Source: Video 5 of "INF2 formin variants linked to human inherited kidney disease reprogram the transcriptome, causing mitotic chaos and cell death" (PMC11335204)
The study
INF2 is a formin, a protein that polymerizes actin into filaments. Mutations in it cause an inherited kidney disease, focal segmental glomerulosclerosis. The authors express normal or disease-linked INF2 in cultured renal epithelial cells and human podocytes and examine the cells, including their nuclei and division.

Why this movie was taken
Other formins are known to localize to structures used in nuclear and cell division, so the authors followed normal (wild-type, wt) INF2 in living dividing cells. The cells are MDCK (dog kidney epithelium) expressing GFP-tubulin (green, microtubules) and Cherry-tagged wt INF2 (red), with DNA stained by SiR-DNA (blue). Top panel: merge of the three colours. Bottom panel: the wt INF2 channel alone, in grey. There are 25 frames; the printed clock runs from 00:00 to 00:48, with no unit shown but most likely hours:minutes, about 2 min per frame. Scale bar 5 µm.

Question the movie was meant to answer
Where is wild-type INF2 in a cell during division, relative to the microtubules and DNA, and does its distribution change over time?

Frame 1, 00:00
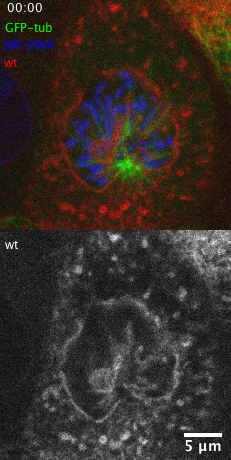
This MDCK cell is in early mitosis, at about the transition from prophase to prometaphase. Its chromatin has condensed into separate rods, and GFP-tubulin is concentrated in a bright aster at a notch in the nuclear border, with microtubules reaching in among the chromosomes. The chromosomes fan out around this entry point, as expected when microtubules begin to engage them. Only one aster is clear; the second pole may lie out of focus or close to the first.

Wild-type INF2 still outlines the nuclear region, but this rim has gaps and an indentation beside the aster, and INF2 also forms strands and a rounded patch among the chromosomes. These are probably folds or fragments of nuclear envelope being pushed in and torn by microtubules, though a separate spindle-associated pool is possible. INF2 puncta also dot the cytoplasm, perhaps vesicles or ER.

In other work, INF2 nucleates, elongates and severs actin filaments, and one isoform anchors to the ER, which is continuous with the nuclear envelope; formins also influence microtubules. Normally the envelope disperses, a bipolar spindle aligns and separates the chromosomes, and cytokinesis divides the cell. The movie asks whether INF2 follows membranes, spindle or division machinery; actin itself is not labelled.

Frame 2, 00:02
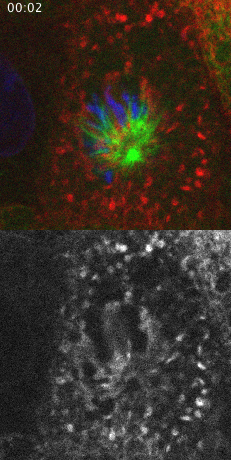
The cell has lost its nuclear envelope and entered prometaphase: within about 2 minutes the continuous INF2 rim has gone, and microtubules now fill much of the former nuclear space. Tubulin has assembled into a dense fan from the bright aster, with a second, more diffuse concentration beside it that may be the other pole or a bundle of fibres. Chromosomes lie radially along the fan, mostly on one side, with a straggler near the aster, as expected if kinetochores are captured by microtubules from poles not yet well separated. Fewer chromosomes are visible on the opposite side, so they have either been drawn in or left the focal plane.

INF2 has not vanished with the rim. It persists as ragged strands around and between the chromosomes, overlapping part of the fan, and as cytoplasmic puncta. This fits envelope membrane dispersing into ER and being caught among spindle fibres, though direct microtubule binding is not excluded.

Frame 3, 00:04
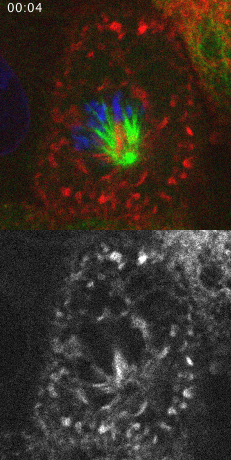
The spindle is consolidating into a half-spindle: the loose tubulin fan has sorted into a few thick bundles that converge on one pole, with chromosomes gathered at their far ends. These bundles are probably kinetochore fibres forming as attachments mature, while pushing along the chromosome arms may help hold the chromosomes away from the pole. The diffuse tubulin beside the aster now looks more like one of these bundles than a second pole, so no bipolar axis is visible in this plane. The straggler chromosome is no longer seen near the aster.

INF2 has become more ordered too, with a bright wedge between the tubulin bundles that points toward the pole and thinner strands radiating beside it. The wedge is strongest where tubulin is weaker, so INF2 does not simply coat every microtubule. Membrane trapped and aligned between fibres would explain this, as could INF2 on actin or a microtubule subset. INF2 stays low over the chromosomes, while elongated strands and puncta persist in the cytoplasm.

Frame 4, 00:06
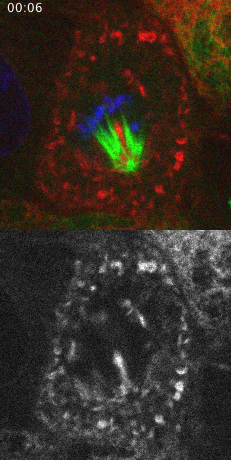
The cell is still in prometaphase and is gathering its chromosomes. The separate radial rods have become a more compact, broken arc at the distal ends of the tubulin fibres, with one chromosome apart on the other flank. The fan has narrowed into two dense groups of bundles converging on the pole, probably as kinetochore fibres mature and motors and crosslinkers draw microtubules together. No opposing pole or fibres are clear beyond the chromosomes, so the spindle is either tilted out of this plane or not yet bipolar.

The INF2 wedge has persisted and sharpened into a narrow rod along the gap between the bundles, with a smaller patch near the pole. This makes it a spindle-embedded structure rather than a passing vesicle, but not a general microtubule coat. Membrane squeezed between tightening fibres fits well, and an actin cable remains possible. Its tip stops short of the chromosomes, so a chromosome link is not evident. Elsewhere, INF2 puncta lie mostly toward the cell periphery, and the thin strands beside the pole have become less distinct.

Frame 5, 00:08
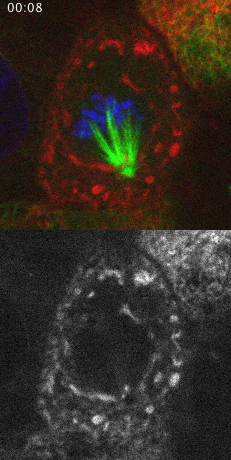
The half-spindle is maturing and being cleared of INF2. Tubulin now runs in longer, thinner, better separated bundles from the bright pole, and their tips reach in among the chromosomes. They are probably kinetochore fibres, though attachment itself is not resolved. The chromosomes have gathered into a broader, fuller group across the fibre ends, and the one that lay apart can no longer be told from it. There is still no clear opposing pole, so this is prometaphase, in a spindle that is tilted or still monopolar in this plane.

The INF2 rod between the bundles has gone, leaving only small spots near the pole, so it was a transient occupant, not a stable spindle part as I implied. INF2 now borders the spindle region, with a new curved strand running up to the pole. In other cells, ER is cleared from mitotic chromatin toward spindle poles along microtubules; similar clearance fits here, but the rod may have left focus or disassembled.

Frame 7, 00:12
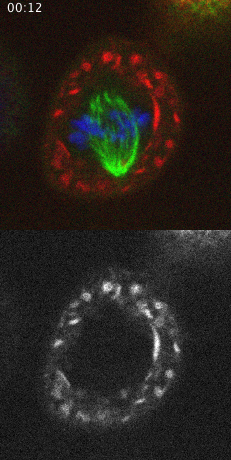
The cell is completing a bipolar spindle and bringing its chromosomes to the middle. Microtubules at first just poked past the chromosomes, and now they continue beyond them as curved bundles bending toward a second, poorly focused pole. The chromosomes have shifted from the fibre tips to an uneven band across the spindle, with some still at its flanks, so this is late prometaphase. Balanced pulling and pushing from two poles probably drives this. The cell has also become rounder in section, as mitotic rounding would make it, but the neighbours left focus over the same 4 minutes, so the imaged plane has changed too. The second half-spindle may therefore have come into view rather than newly formed, which favours the tilted-spindle reading.

INF2 is now almost absent from the spindle and chromosomes, apart from a faint trace near the focused pole. It forms a peripheral ring of spots and short strands, with a long curved strand alongside the spindle. That resembles mitotic ER sheets seen edge-on, fits the membrane-free zone that surrounds the spindle in other cells (PMC10336565), and argues against stable binding to spindle microtubules.

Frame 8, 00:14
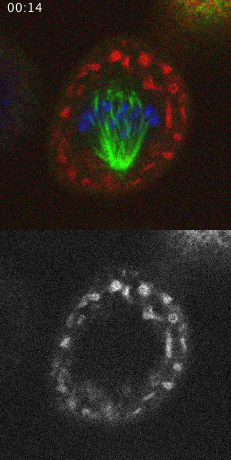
The cell is still in late prometaphase, and its chromosomes are becoming more evenly shared across the spindle. The large chromosome mass on one flank has given way to smaller groups on both flanks and short pieces between the fibres, though at least one still sits toward the focused pole. This is probably ongoing congression, as kinetochore fibres and chromosome-arm motors adjust positions, but a slightly different optical slice could contribute. Tubulin bundles splay from that pole and continue past the chromosomes, where they end as short, nearly parallel stubs. The second pole I inferred is therefore still unconfirmed; the far half probably tilts out of plane.

INF2 stays excluded from the spindle interior and chromosomes. The strand alongside the spindle is shorter and straighter, a diffuse INF2 haze lies around the focused pole, and some peripheral spots have hollow centres. Those spots are probably INF2-coated vesicles or curled membranes, so ER sheets alone no longer explain the ring.

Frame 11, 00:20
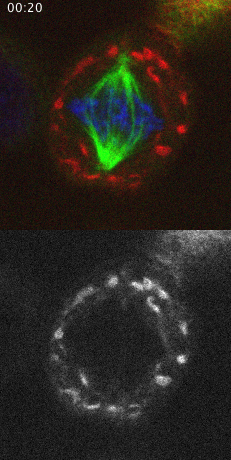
The cell now has a clear bipolar spindle, with its chromosomes gathered at the equator in late prometaphase or early metaphase. A lone tubulin tip beyond the chromosomes was followed by a thicker bundle and then, within the last 2 minutes, a full set of fibres converging on a second pole. This confirms the pole I left open. Chromosomes were already collecting midway before it appeared, so the spindle probably rotated into the imaged plane, perhaps pulled by cortical dynein on astral microtubules; a short tubulin plume now reaches from the new pole toward the cortex. Late strengthening of that half could contribute. The chromosome band is broad and ragged, so either alignment is unfinished or the plate is seen obliquely.

INF2 stays outside the spindle and chromosomes, with no clear enrichment at either pole. The haze near the first pole has given way to discrete strands, and fewer peripheral spots look hollow. Spots and curved strands interconverting in cross-section fit remodelling or reoriented membrane, more than a fixed vesicle population.

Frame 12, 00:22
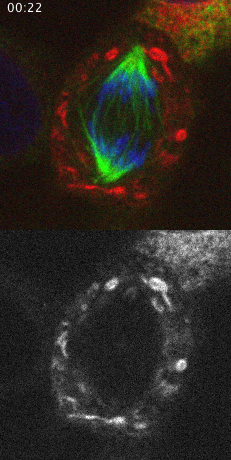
The cell has entered anaphase: within about 2 minutes its single chromosome band has split into two sets drawn toward opposite poles, with arms trailing toward the midzone. Separase has probably cut cohesin after checkpoint release, letting shortening kinetochore fibres pull sister chromatids apart (anaphase A). The poles are also roughly a fifth farther apart, so anaphase B has probably begun, although tilt could add to this. Faint, long microtubules span the gap, probably interpolar fibres. Thin chromatin along one spindle edge nearly links the sets, suggesting stretched or late-separating arms. The ragged band at 00:20 was therefore probably a metaphase plate close to anaphase, not unfinished alignment.

INF2 is still excluded from the spindle, chromosomes and new midzone, and its cleared zone has elongated with the spindle. INF2 now marks clear hollow bodies, one with a tail, and a strand running just beyond one pole. These fit vesicles or tubulating membrane, strengthening a membrane association. No equatorial enrichment has appeared.

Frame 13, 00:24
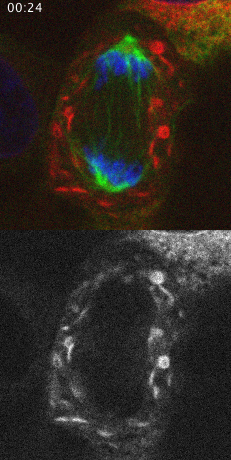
The cell is well into anaphase, with both halves of the process advancing. The chromosome sets have moved from about 9 to 14 µm apart in 2 minutes and now sit close against the poles, where the kinetochore fibres have shortened to small caps (anaphase A), while the poles have moved apart by roughly another 15%, to about 20 µm (anaphase B). Continued separation along an elongating cell makes tilt alone a less likely explanation for the earlier pole movement. The chromatin that nearly linked the sets has mostly withdrawn, leaving short trailing arms, so those sisters were probably late-separating rather than bridged. Only sparse interpolar microtubules cross the midzone, without a dense central bundle yet.

The cell has narrowed on one flank near the equator, where the border and nearby INF2 bodies have moved inward. This may be an asymmetric furrow starting, but elongation could also cause it.

INF2 remains outside the spindle and chromosomes, its cleared zone longer and narrower. INF2-bearing strands and round bodies line both flanks, as displaced membranes would; no distinct cortical INF2 band marks the equator.

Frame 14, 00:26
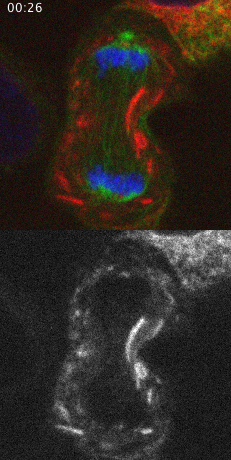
The cell has started cytokinesis: a deep furrow has cut in from one flank within about 2 minutes, while the opposite flank has drawn in less. This confirms that the narrowing at 00:24 was an early furrow rather than elongation alone. RhoA-driven actomyosin contraction at the equator probably powers it, though neither is labelled. The chromosome sets have moved roughly a fifth farther apart and packed into compact bars, with trailing arms mostly withdrawn, so this is late anaphase. Polar tubulin has dwindled as fine, parallel midzone microtubules have become more numerous, consistent with kinetochore fibres disassembling and a central spindle forming.

INF2 now lines the deep side of the furrow as a long, curved strand with a hollow body beside it, where rounder bodies lay before. The strand sits inside the furrow cortex, separated from it by a thin layer containing tubulin, so it is probably membrane pushed inward and flattened, not contractile ring. Local INF2 recruitment remains possible. INF2 still avoids chromosomes and most of the midzone.

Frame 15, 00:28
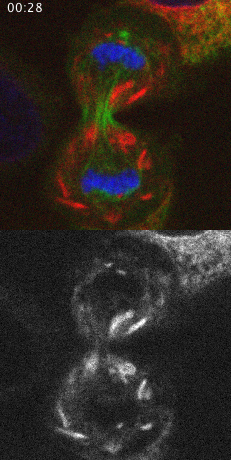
The cell has pinched most of the way through at its equator: within about 2 minutes the neck has narrowed from about 11 to 5 µm. The furrow advanced mainly from the deep flank, while the opposite side moved in much less, so cytokinesis remains strongly asymmetric; furrows in MDCK cysts also ingress asymmetrically, there placing the midbody at the apical membrane (PMC5117205), although the apical side is not marked here. The closing furrow has gathered the loose midzone microtubules into a few thick bundles through the neck, probably with crosslinkers such as PRC1 and kinesin-6 stabilizing their overlaps. No discrete midbody is evident yet. The chromosome sets are hardly any farther apart, so anaphase B has probably largely finished, and telophase is near.

INF2 has been sorted largely to either side of the neck. The strand that followed the furrow now lies in one daughter as a shorter rod beside another, while the other daughter holds INF2 clusters on both flanks of the neck. Faint INF2 strands still thread the neck among the microtubule bundles, probably membrane continuous between the two halves. At the furrow tip, bundled tubulin lies nearest the cortex, with no INF2 band. This favours displaced membrane over a contractile-ring pool, although the clusters could reflect local recruitment. INF2 still largely avoids the chromatin.

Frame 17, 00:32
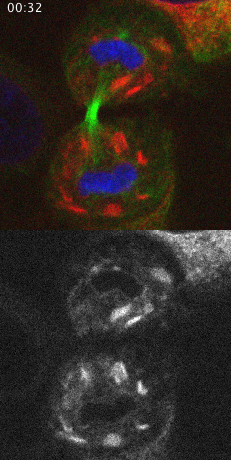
The furrow has nearly finished closing, turning the neck into a thin intercellular bridge. The separate midzone bundles were squeezed into one dense tubulin cable within about 2 minutes. The cable has since stayed about 1.1–1.2 µm wide while the neck around it closed more slowly, to about 2.4 µm. This is probably an early midbody, formed as the ring compacts crosslinked microtubules, but no tubulin-poor gap yet marks its centre. The bridge lies near one flank, the end point of the asymmetric furrow. The chromatin has become thicker and smoother without moving farther apart, and most polar tubulin has faded, so the daughters are in telophase. One daughter keeps a small bright tubulin focus on the far side of its chromatin, probably its centrosome.

INF2 is not detectably enriched in the bridge, which crosses a dark gap in its signal. The faint strands that threaded the neck at 00:28 were already gone by 00:30, as though membrane was squeezed out or thinned below detection as the bridge closed; this argues against a stable ring or midbody pool here. The rods and hollow bodies persist within the daughters, and a fresh patch has appeared beside one chromatin set. Faint INF2 now outlines the chromatin more sharply, more completely in one daughter than the other, perhaps as ER gathers for envelope reassembly, but there is no continuous nuclear rim.

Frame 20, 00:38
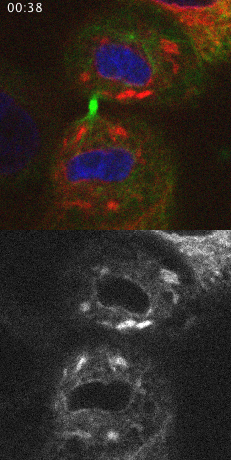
The daughters are rebuilding nuclei and reducing the bridge to a midbody. Their chromatin is swelling, smoothing and dimming as it decondenses, its profile growing by half or more, and INF2 now traces a thin, nearly continuous rim around each mass. The rim sharpened gradually over about 6 minutes, first in one daughter and then in the other, as expected if INF2-bearing ER wraps chromatin and joins the re-forming envelope, with INF2 still excluded from the interior. This reverses the rim loss at 00:02 and strengthens the membrane reading, although envelope sealing is not tested here.

The tubulin cable shortened steadily from its ends, from about 4 to 2 µm, leaving a compact, bright body as the microtubules fanning into each daughter were lost, probably by depolymerization outside the stabilized overlap. Meanwhile the daughter that kept a centrosome-like focus has grown microtubules outward from it into the cytoplasm, so an interphase array is starting to replace the division machinery. The nuclei have moved about a fifth closer, probably recentring as the daughters relax and respread. The midbody still lacks clear INF2. In that same daughter two INF2 rods have aligned end to end beside the border facing its sister; they may be membrane or an early cortical pool. In the other, several bodies have shrunk or faded, perhaps returning INF2 to the ER.

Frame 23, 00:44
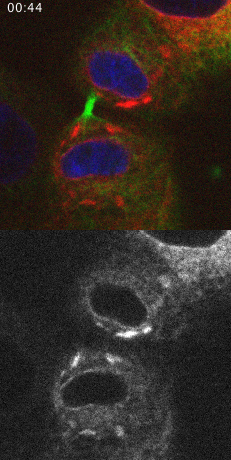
The daughters are rebuilding interphase nuclei and flattening back into the epithelium. Their nuclei have grown, by about a quarter in one and a tenth in the other, and become more rounded, while INF2 keeps a rim around each. This suggests continued decondensation and envelope expansion with INF2 retained at the nuclear border. The rim is too thin to assign to one membrane here: ER-linked INF2 could lie on the outer surface, but elsewhere INF2 has also been found at the inner nuclear membrane (PMC11549082). The interior stays INF2-poor. The nuclei have moved about another eighth closer, and one daughter has closed the dark gap with its neighbour, consistent with respreading.

The midbody persists without clear INF2. Its tubulin shortened further until 00:40, then reversed and lengthened by about half into a thinner, tilted rod with a short fan into one daughter; movement of the daughters is probably stretching or reorienting the bridge. Abscission is not seen.

INF2 bodies away from the sister-facing border shrank and faded over several minutes in one daughter, while its diffuse cytoplasmic signal became more even, fitting return to a dispersed membrane pool, though loss of focus is possible. Rods beside the sister-facing border persisted in both daughters. They briefly looked nearly continuous in one, around 00:40, before drawing partly apart, so they are longer-lived than the other bodies, perhaps an early junctional or cortical pool.

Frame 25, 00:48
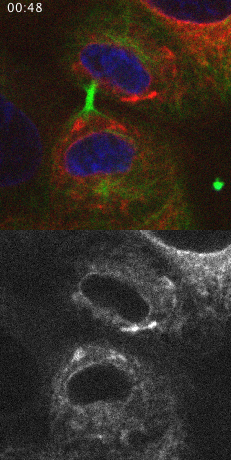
The daughters are settling into early interphase. The upper daughter's nucleus has lengthened by about a fifth, both nuclei keep distinct INF2 rims with INF2-poor interiors, and they have stopped approaching each other, so recentring has probably paused. In the lower daughter, tubulin has gathered beside the nucleus, opposite the bridge, with microtubules spreading from it. This is probably a centrosome rebuilding the interphase array, later than in the upper daughter, whose array already spreads from the matching side of its nucleus. The midbody rod still connects the daughters without clear INF2 and has lengthened by about another quarter, to roughly 3.5 µm, although the nuclei did not move apart. The bridge is therefore still being drawn out or tilted into view, and abscission lies beyond the movie.

The INF2 bodies are changing unequally. The upper daughter's two rods remain along its sister-facing border, linked only by a thinner, dimmer strand than at 00:40, and a curved strand is again visible near its flank, as at 00:38, while the lower daughter's patches have loosened and its distant bodies faded. This weakens my idea of a matching junctional pool in both cells.

Overall, INF2 leaves the nuclear rim, is largely cleared from the spindle, then returns around the new nuclei, as an ER-linked membrane protein would.

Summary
The mitotic spindle captures and separates chromosomes while the nuclear envelope disassembles and later re-forms; INF2 follows a course expected of ER and envelope membrane. At 00:00 (clock probably hours:minutes), chromosomes were condensed and an aster indented an INF2-marked nuclear rim. The rim was gone by 00:02. INF2 strands lingered among the chromosomes, with a wedge between spindle fibres at 00:04–00:06, then largely cleared by 00:08. The far half of the spindle appeared from 00:10, partly because the imaged plane changed as the cell rounded, and its pole was clear by 00:20, probably through spindle rotation, as the neighbours' focus hardly changed in the last 2 minutes. Anaphase began between 00:20 and 00:22: the chromosome sets reached about 14 µm apart by 00:24 and 17 µm by 00:28 as the poles separated. An asymmetric furrow was clear at 00:26, compressed midzone microtubules into bundles by 00:28 and left a thin bridge by 00:32. INF2 stayed mainly in peripheral bodies and strands, some flanking the furrow. Nearly continuous INF2 rims surrounded both decondensing chromatin masses by 00:38. New microtubule arrays grew from centrosome-like foci, first in one daughter, then in the other. At 00:48 the daughters had interphase-like nuclei but remained joined by a tubulin-rich bridge.

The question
The movie answers where INF2 goes clearly for this one cell, in one optical plane, but explains why only partly. INF2 outlines the nucleus at 00:00, mixes briefly with spindle fibres at 00:02–00:06, then is largely excluded from spindle and chromosomes (00:08, 00:22), lying in peripheral strands and bodies. During cytokinesis it flanks the neck and only faint strands thread it (00:28); these are gone by 00:30, without a clear band at the furrow or enrichment in the midbody. It returns around both nuclei by 00:38 and remains there at 00:48. This distribution fits ER and nuclear-envelope membrane, and the zone free of endomembranes around spindles in other cells (PMC10336565). An interphase neighbour shows INF2 as a mesh, and the same study's movie of a mitotic cell with disease-linked INF2 L76P shows it closely matching the ER marker sec61. No membrane or actin marker tests this in the present cell, however. Weak spindle, cortical or out-of-plane pools cannot be excluded.

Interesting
1. INF2 gathers into bright hollow, tailed and rod-shaped bodies (00:22, 00:28), many of which later fade. They could be stacked ER, vesicles or overexpression-induced membrane aggregates; overexpressing another ER protein, calnexin, makes stacked ER even with a monomeric Cherry tag (PMC2737311). I am confident of the shapes, not their identity. Imaging endogenously tagged INF2 with ER and endosome markers, followed by correlative electron microscopy, would test this.

2. An INF2 wedge sits between the early spindle fibres at 00:04–00:06 and has gone by 00:08. It may be trapped envelope membrane or a short-lived actin cable. Its presence is fairly certain, its disappearance less so in one plane. Fast volumetric imaging with ER, lamin and F-actin markers, plus dynein or actin inhibition, would distinguish these.

3. An INF2 strand beside the deeper furrow precedes rods near the sister-facing border, which persist in the upper daughter to 00:48. They could mark membrane near a new junction, but this is speculative, as continuity was not tracked. Junction and actin markers across many divisions, with INF2 depletion, would test for a role.

